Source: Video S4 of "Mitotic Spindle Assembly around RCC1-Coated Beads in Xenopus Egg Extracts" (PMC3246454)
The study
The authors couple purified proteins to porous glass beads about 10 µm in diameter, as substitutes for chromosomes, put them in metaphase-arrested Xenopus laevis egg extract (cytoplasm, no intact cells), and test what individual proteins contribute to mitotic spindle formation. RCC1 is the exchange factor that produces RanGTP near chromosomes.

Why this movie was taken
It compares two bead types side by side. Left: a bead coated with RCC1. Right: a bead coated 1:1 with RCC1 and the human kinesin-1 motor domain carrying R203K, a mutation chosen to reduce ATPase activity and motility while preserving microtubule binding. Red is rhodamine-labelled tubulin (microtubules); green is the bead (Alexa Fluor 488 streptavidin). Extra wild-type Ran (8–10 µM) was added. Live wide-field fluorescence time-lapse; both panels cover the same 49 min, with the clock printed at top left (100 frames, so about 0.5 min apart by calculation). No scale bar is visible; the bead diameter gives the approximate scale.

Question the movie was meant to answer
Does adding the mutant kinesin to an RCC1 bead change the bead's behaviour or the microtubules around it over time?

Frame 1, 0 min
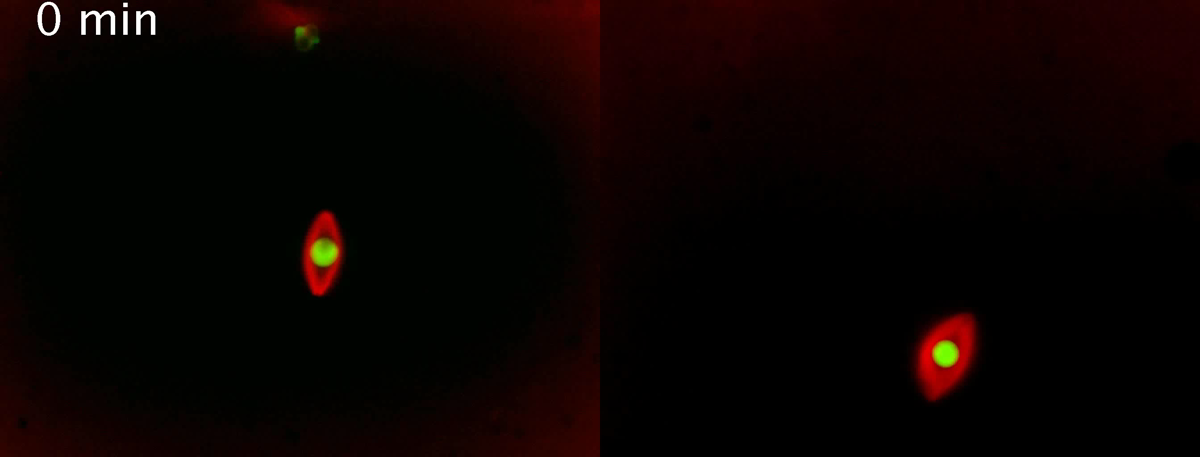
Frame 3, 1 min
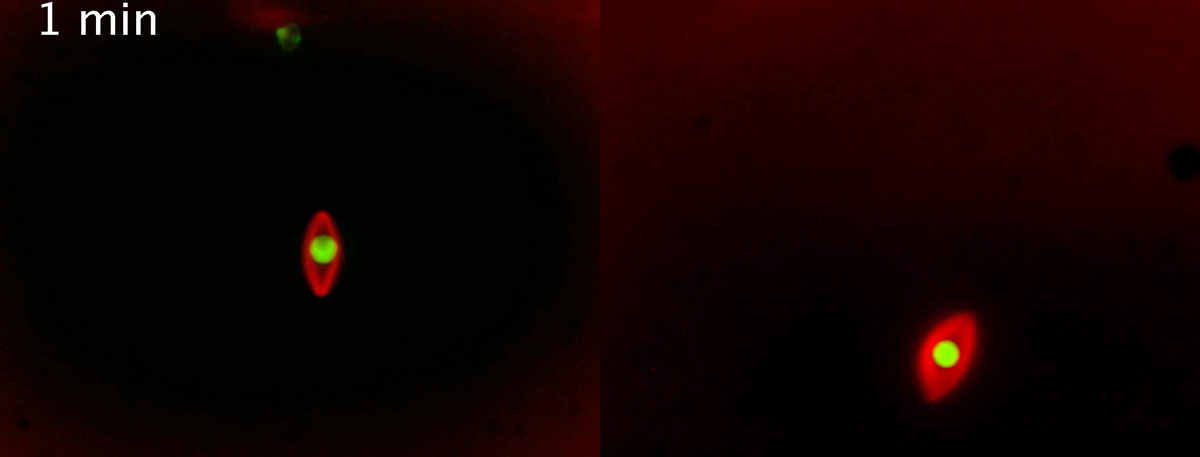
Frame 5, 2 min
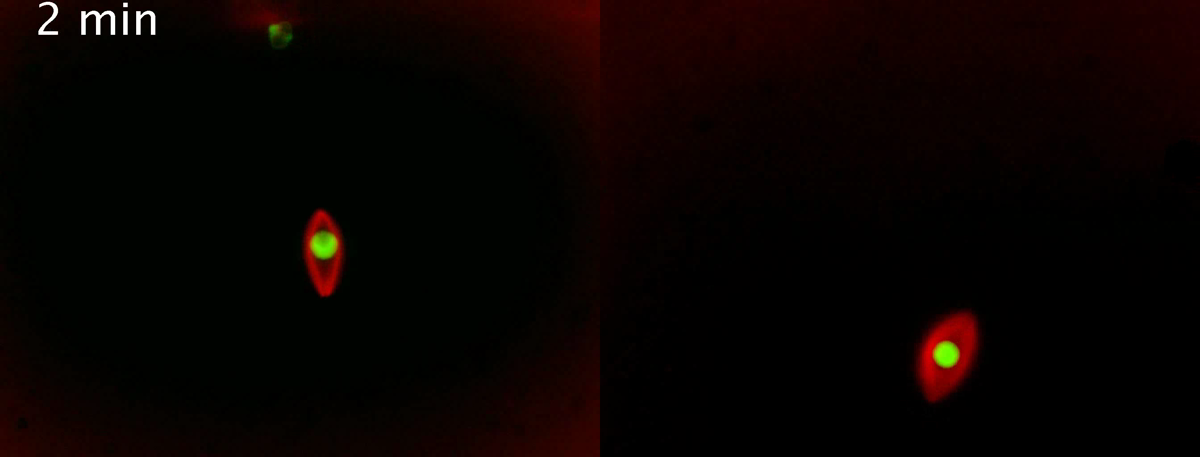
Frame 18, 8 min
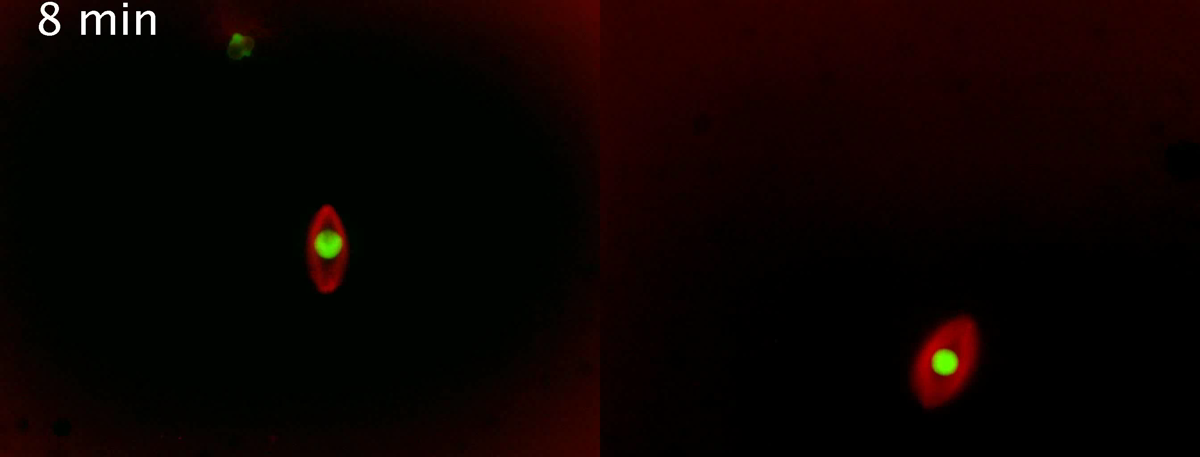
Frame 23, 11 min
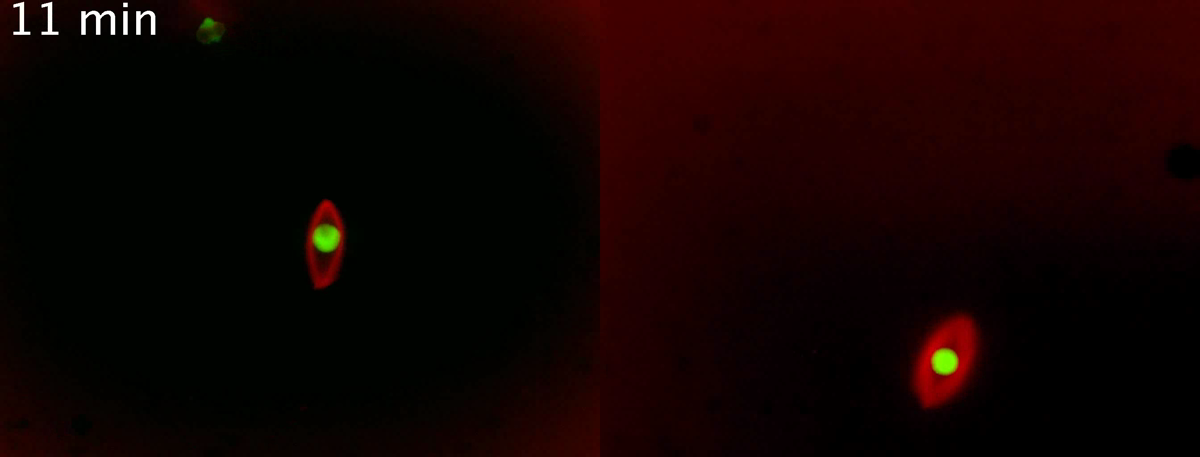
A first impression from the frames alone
A dim patch on the RCC1 bead seems to face the favoured pole and may change sides when the bead does. Seen: for roughly the first 20 min the streptavidin label has a darker sector facing the pole the bead keeps approaching, and the sector holds that direction while the bead slides. Around the 21–23 min crossing the pattern changes. Later frames suggest a faint dark area toward the opposite pole, which the bead then favours. Inference: the bead slides without rolling at first, then turns. An uneven coat could polarize RanGTP output or motor recruitment and so set the direction. The face with more RCC1 would trail, as expected if microtubule growth behind the bead pushes it. The patch is faint and could be out-of-focus shading in a porous bead.

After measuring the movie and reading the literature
One marked RCC1 bead turned while crossing its spindle
A dim spot on one RCC1-coated bead is a real mark showing that the bead turned by more than half a turn during one of its four crossings of the spindle middle; the other three crossings happened without a turn, so the spot does not dictate where the bead goes.

RCC1 beads in egg extract swing between the poles of the spindles they induce. An evenly coated sphere looks the same from all sides, so it is hard to see whether it slides or turns. The left bead of Video S4 has a dim patch that shows this, for one bead.

The tests that would establish a cause are missing: there is no map of RCC1 on the bead, no half-coated bead and no second bead with a usable mark. The one causal test available went against the first reader.

The patch is real. The stain is not clipped, the patch is several times stronger than unevenness on the neighbouring R203K bead, and the texture turns as one piece: frames 10 and 55 match at 0.96 after a half turn and at -0.51 without. Shading would not pass through the side or face away from the occupied half.

For 22 min the bead stays in the upper half with the patch toward the upper pole. It then crosses, and the patch sweeps about 205-235 degrees in 5 min while the bead advances less than one radius. More than half the turn precedes the midpoint, though an earlier swing of about 50 degrees led to no crossing. Until frame 72 patch and side agree in 93-100% of frames. The described pattern is therefore there.

The causal reading fails the count. The bead crosses three more times without a flip, so a flip goes with 1 of 4 crossings, and the patch faces the occupied side in 3 of 5 stays. Until frame 72 the bead moves toward and away from its dim face about equally; in the short block after that, 75% of frames go toward it. The stain is streptavidin added to the extract, so dim need not mean less RCC1. Tubulin is not brighter on the bright side, though pole distance confounds that.

I take the patch for a passive mark on a bead turned once during a crossing and later turning along with its spindle. What turned it is untested. One flank brightened during the flip, but flank asymmetry does not predict turning elsewhere.

No other movie repeats it: 0 of 4, none a fair test. The S1 chromatin bead does not turn.

The paper plots only bead position and spindle length, and the passages read do not mention bead turning. Nearest related work opened concerns ActA polarity and Listeria speed. This is a modest single-bead observation.

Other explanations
1. Uneven RCC1 coat sets the favoured pole: about 0.1. For: frames 1-72 side agreement; at the one flip about 136 deg of turn precedes the midpoint. Against: 1 of 4 crossings has a flip, 3 of 5 stays match; the patch also swung about 50 deg in frames 33-38 without a crossing; the stain is streptavidin added to the extract, not an RCC1 map; tubulin is not higher on the bright side (dim/bright 1.09, 1.30, 1.12, 1.76; confounded by pole distance).
2. Focus or shading: about 0.04. For: focus seems to alter S2 beads. Against: passage through the sideways position and patch facing away from the occupied half at frame 76.
3. Display artefact: about 0.01. Against: no clipping, neighbour bead lacks the pattern.
4. Spindle flanks hold the mark along the axis in two stable orientations: about 0.2, compatible with a passive mark. For: axial order 0.83 outside frames 38-52. Against: one bead; a slow sphere carried by its spindle gives the same.

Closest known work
Nearest: PMC3246454 (opened), same beads and movie; it has the oscillation and a symmetry-breaking proposal. Left as new: only that one such bead visibly turned during one crossing and not during three others.
PMC2699634 (opened, passages): Listeria speed rises with ActA polarity; same idea that surface asymmetry of a nucleator matters, but actin, bacteria and speed rather than pole choice.
PMC2664963 (opened, passages): DNA beads in mouse egg spindles stay at the equator in metaphase and move poleward in anaphase; no bead turning in the passages read.
PMC2738636 (search result only, not opened): actin bead symmetry breaking.
Six searches returned no report of RCC1 or Janus beads turning in a spindle; titles and abstracts of open papers only.

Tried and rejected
Travel direction versus patch: none in frames 1-72; 75% of frames toward the dim face in 73-88. Rotation versus flank asymmetry, and versus asymmetry times axial velocity (r 0.14, shift p 0.49): nothing beyond the one flip. Dim-side versus bright-side tubulin: opposite to prediction but confounded. S2 patch versus trail: two estimators gave small, inconsistent dipoles, and the zoom shows two dim zones with an abrupt change, so not used. The first late offsets (to -24 px) came from losing the faint pole and were replaced. A check failed on frame 69.

